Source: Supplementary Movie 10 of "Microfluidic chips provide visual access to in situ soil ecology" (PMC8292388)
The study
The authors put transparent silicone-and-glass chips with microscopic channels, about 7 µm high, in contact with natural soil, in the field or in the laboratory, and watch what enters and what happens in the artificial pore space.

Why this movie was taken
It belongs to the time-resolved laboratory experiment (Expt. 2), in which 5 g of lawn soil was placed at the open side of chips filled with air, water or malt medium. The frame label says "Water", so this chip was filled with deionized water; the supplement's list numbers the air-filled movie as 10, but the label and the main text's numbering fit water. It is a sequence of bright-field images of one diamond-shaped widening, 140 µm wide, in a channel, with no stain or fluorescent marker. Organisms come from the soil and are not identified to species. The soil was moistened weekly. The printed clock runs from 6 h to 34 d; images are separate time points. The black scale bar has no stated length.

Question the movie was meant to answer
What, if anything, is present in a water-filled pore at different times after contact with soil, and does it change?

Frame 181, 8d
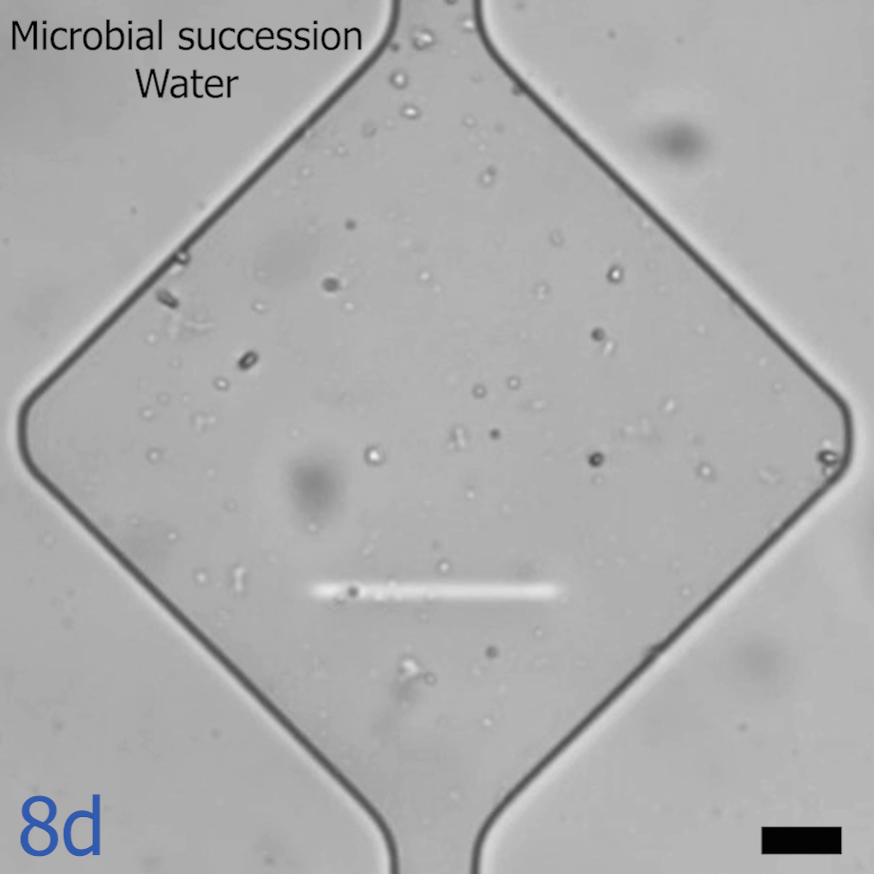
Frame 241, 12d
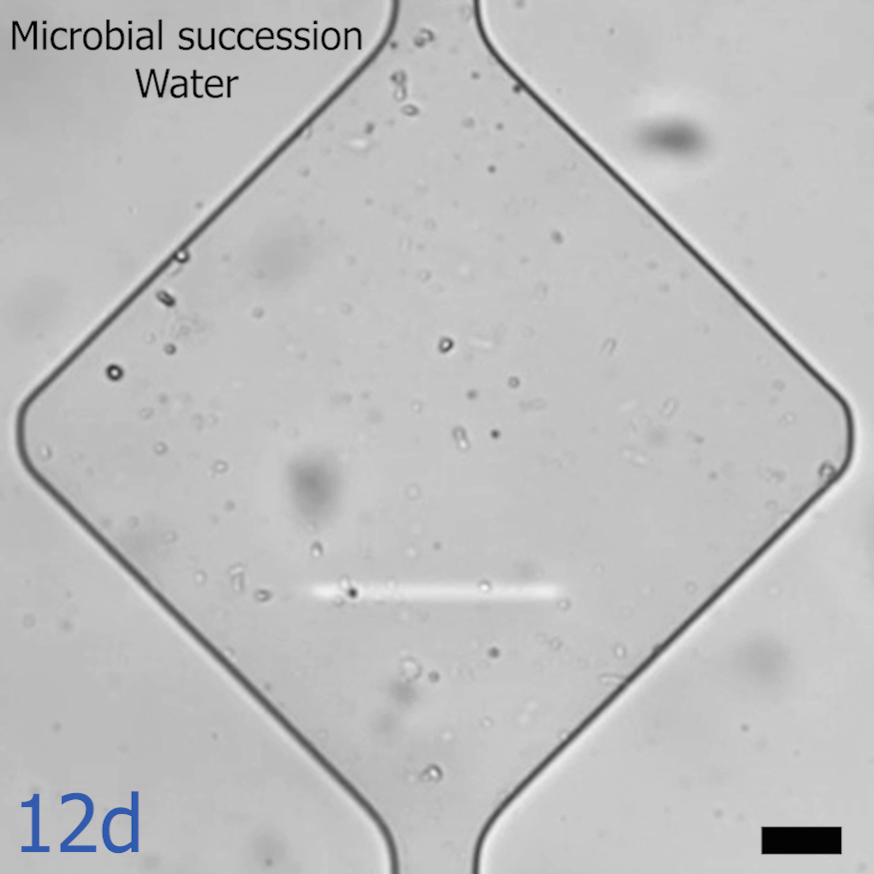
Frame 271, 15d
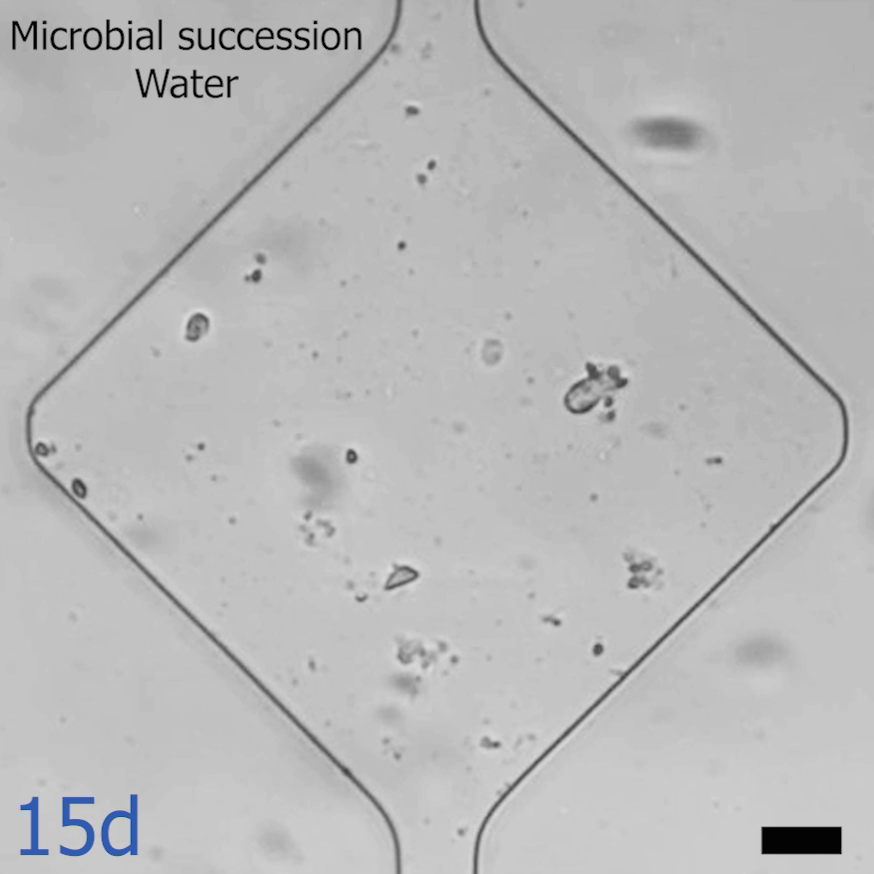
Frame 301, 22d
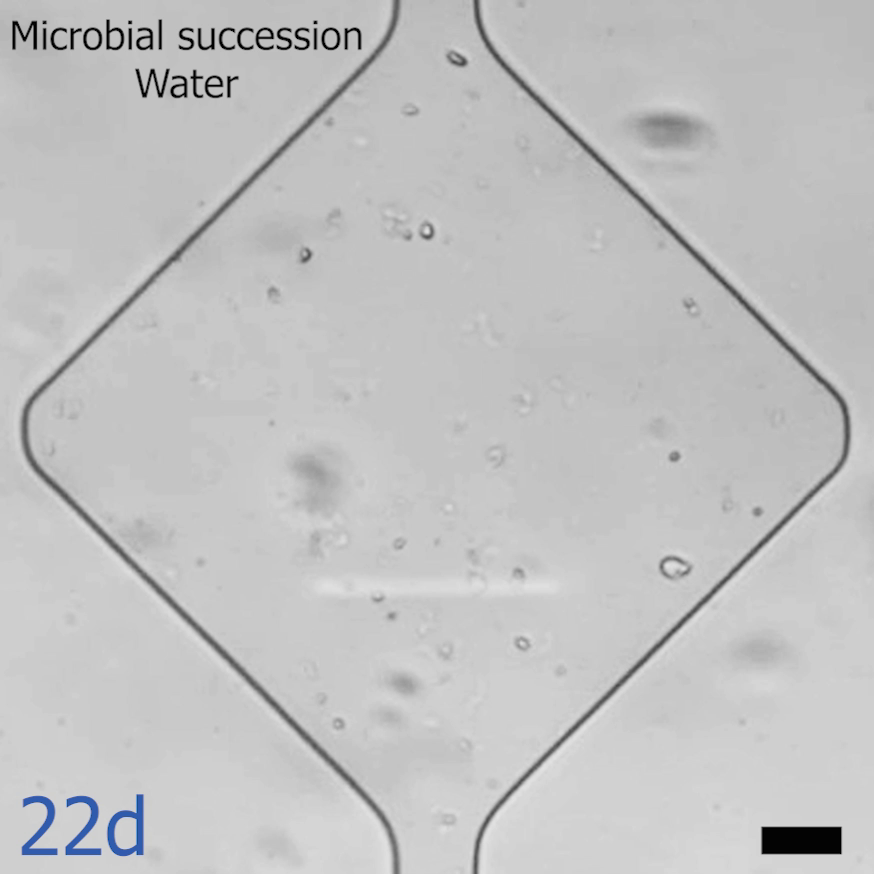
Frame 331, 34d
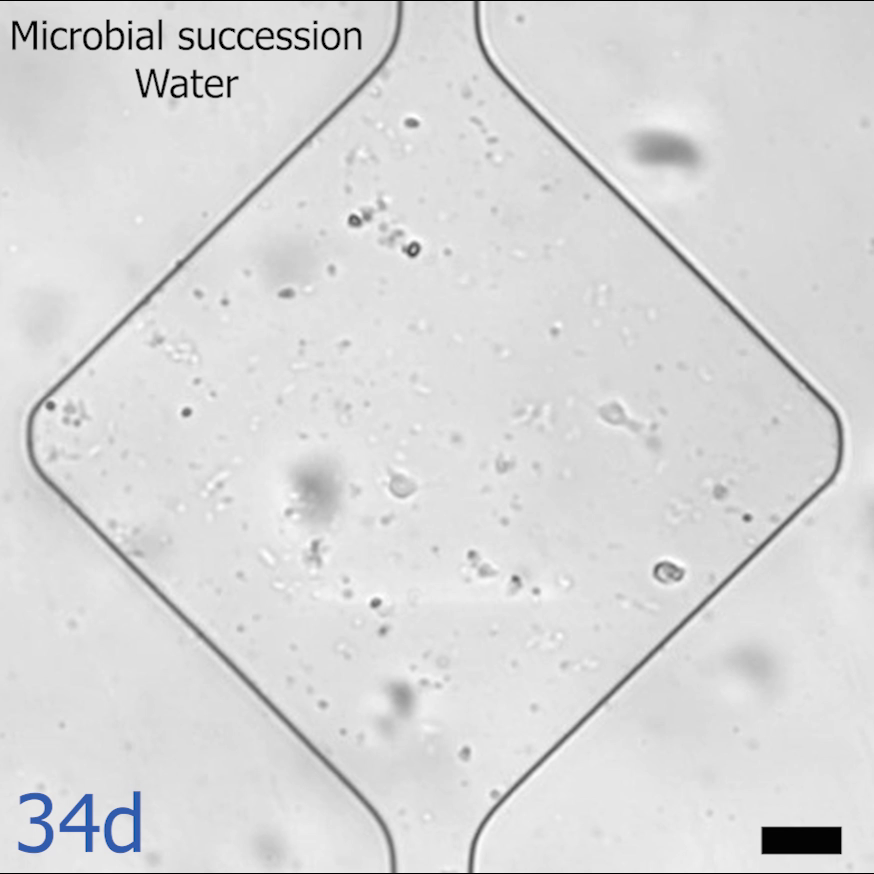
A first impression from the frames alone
Long-attached bodies are stripped and a mixed load of debris arrives together between 12 and 15 d. Seen: several bodies that kept their places from 6 h to 12 d are missing at 15 d, in a view about as sharp as 2 d. In the same interval an 8 µm oval, an angular grain-like body and loose clusters appear. Established: a moving air-water interface can detach particles that ordinary flow leaves in place, and it can carry new colloids in. Inference: the pore or a nearby channel may have partly drained and refilled between images, which would reset colonization. A strong liquid pulse or grazing are alternatives, but loss and varied arrivals together favour a physical event. No meniscus or bubble is visible.

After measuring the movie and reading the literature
Long-settled specks vanish from a soil-chip pore
In one water-filled artificial soil pore, eight of nine tiny bodies that had stayed in place for twelve days were gone at the next image three days later, when larger debris and a protist were present; what removed them was not filmed.

What is missing comes first. This is one pore, seen in twelve still images. Nothing was filmed between 12 and 15 d, watering dates are not given, and no second water pore is published. The cause is therefore untested.

The loss itself is real. After alignment, nine bodies, mostly 1-2 µm, hold their places from 6 h to 12 d; eight of nine are absent at 15, 22 and 34 d. Because I picked those by eye, I also chose a cohort without looking past 9 d: of six, five remain at 12 d and one at 15 d, with up to about two possibly chance. As a check on focus, I planted the specks' own 12 d images into empty places: 109 of 120 were detected at 15 d, and all 120 at 22 d. Their fainter 9 d images were found only 38 times in 120 at 15 d, but 105 at 22 d. Focus alone is thus unlikely.

The loss was not limited to small or old bodies. Between 12 and 15 d, 1 of 15 small and 2 of 15 larger objects kept their place. In the previous three days, 8 of 11 and 6 of 10 did. At 15 d an oval with attached grains, an angular grain and loose clusters are new.

One correction is needed. The pore also turned over at 2-5 d and after 15 d, with equally poor spot matching. What sets 12-15 d apart is the loss of the few that had survived the first turnover.

Moving water is my leading inference (about 60%): loss regardless of size and age, together with new debris, suits it, and the paper documents water dragging particles in other chips. Draining and refilling is one form (about 20%). Interfaces do scrape bacteria off surfaces, but none is seen here and the chips sat in humid sealed dishes. Against any general pulse, the malt pore stayed largely unchanged from 9 to 22 d, and a strict weekly watering cannot explain both the 2-5 d and 12-15 d gaps.

The main rival is biological (about 30%). Supplementary Fig. 3b marks a protist in this pore at 15 and 34 d, and Fig. 2f shows protists deep in the water chip. Grazing plus pushing could empty the places and gather clusters.

The paper prints the 15 d image but omits 9, 12 and 22 d and does not mention the loss. Removal of retained bacteria by transient water is known. What remains new is one small, unreplicated case.

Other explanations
(a) Protist grazing, pushing or carrying, about 30%. For: Supplementary Fig. 3b marks a protist in this pore at 15 and 34 d and none in its earlier panels; Fig. 2f shows protists far into the water chip's channels at the two-month survey; the eight specks are bacterium-sized; particle carrying by an amoeba is in Fig. 1h. Against: loss is equal for larger objects, although pushing could do this.
(b) Partial drain and refill, the first reader's choice, about 20% (inside the physical 60%). For: air-liquid interfaces strip attached bacteria and aggregate colloids; water regressed and refilled in Expt. 1 chips; in Movie 13 spots persist only at the null level (12, null 11) when air re-enters between 36 and 41 d. Against: sealed humid dishes; no bubble or deposit line; one of nine bodies stayed.
(c) Gradual detachment, death or decay, about 7%. Against: level 0.26-0.27 from 5 to 12 d.
(d) Focus, alignment or compression hides the bodies, about 3%. For: low recovery of faint 9 d implants at 15 and 34 d. Against: high recovery at 22 d in every case, three later images all empty, ninth body visible throughout.

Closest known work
Nearest: PMC8292388 (source, opened): same chips, reports water dragging particles and displacing bacteria. Left as new: one pore in which long-held bodies survive an early turnover and are lost in a later gap.
PMC5460265 (opened, passages): an air bubble scrapes Pseudomonas off a microchannel; cites interfaces detaching bacteria and aggregating colloids. Same candidate mechanism; there the interface was imposed, here none is seen.
PMC10467344 (opened, passages): repeated rainfall releases a small share of retained E. coli and E. moraviensis from sand; most accessible cells leave first. Same kind of process, bulk column not a pore.
PMC5686139, PMC11596943, PMC12676721: search openings only; related settings, not this observation.

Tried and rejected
Alignment on the walls alone gave about 2% scale differences at some focus settings, so positions were refitted from matched spots. The first list of long-held points included the bright bar and blurred smudges, later masked. Apparent survivors at (276,424) and (420,181) were judged by eye to be new bodies near old places. Rejected: that 12-15 d is the only turnover; that weekly watering alone sets the timing; that only bacterium-sized bodies were lost. Searches found no report of this event, in a library limited to open papers.

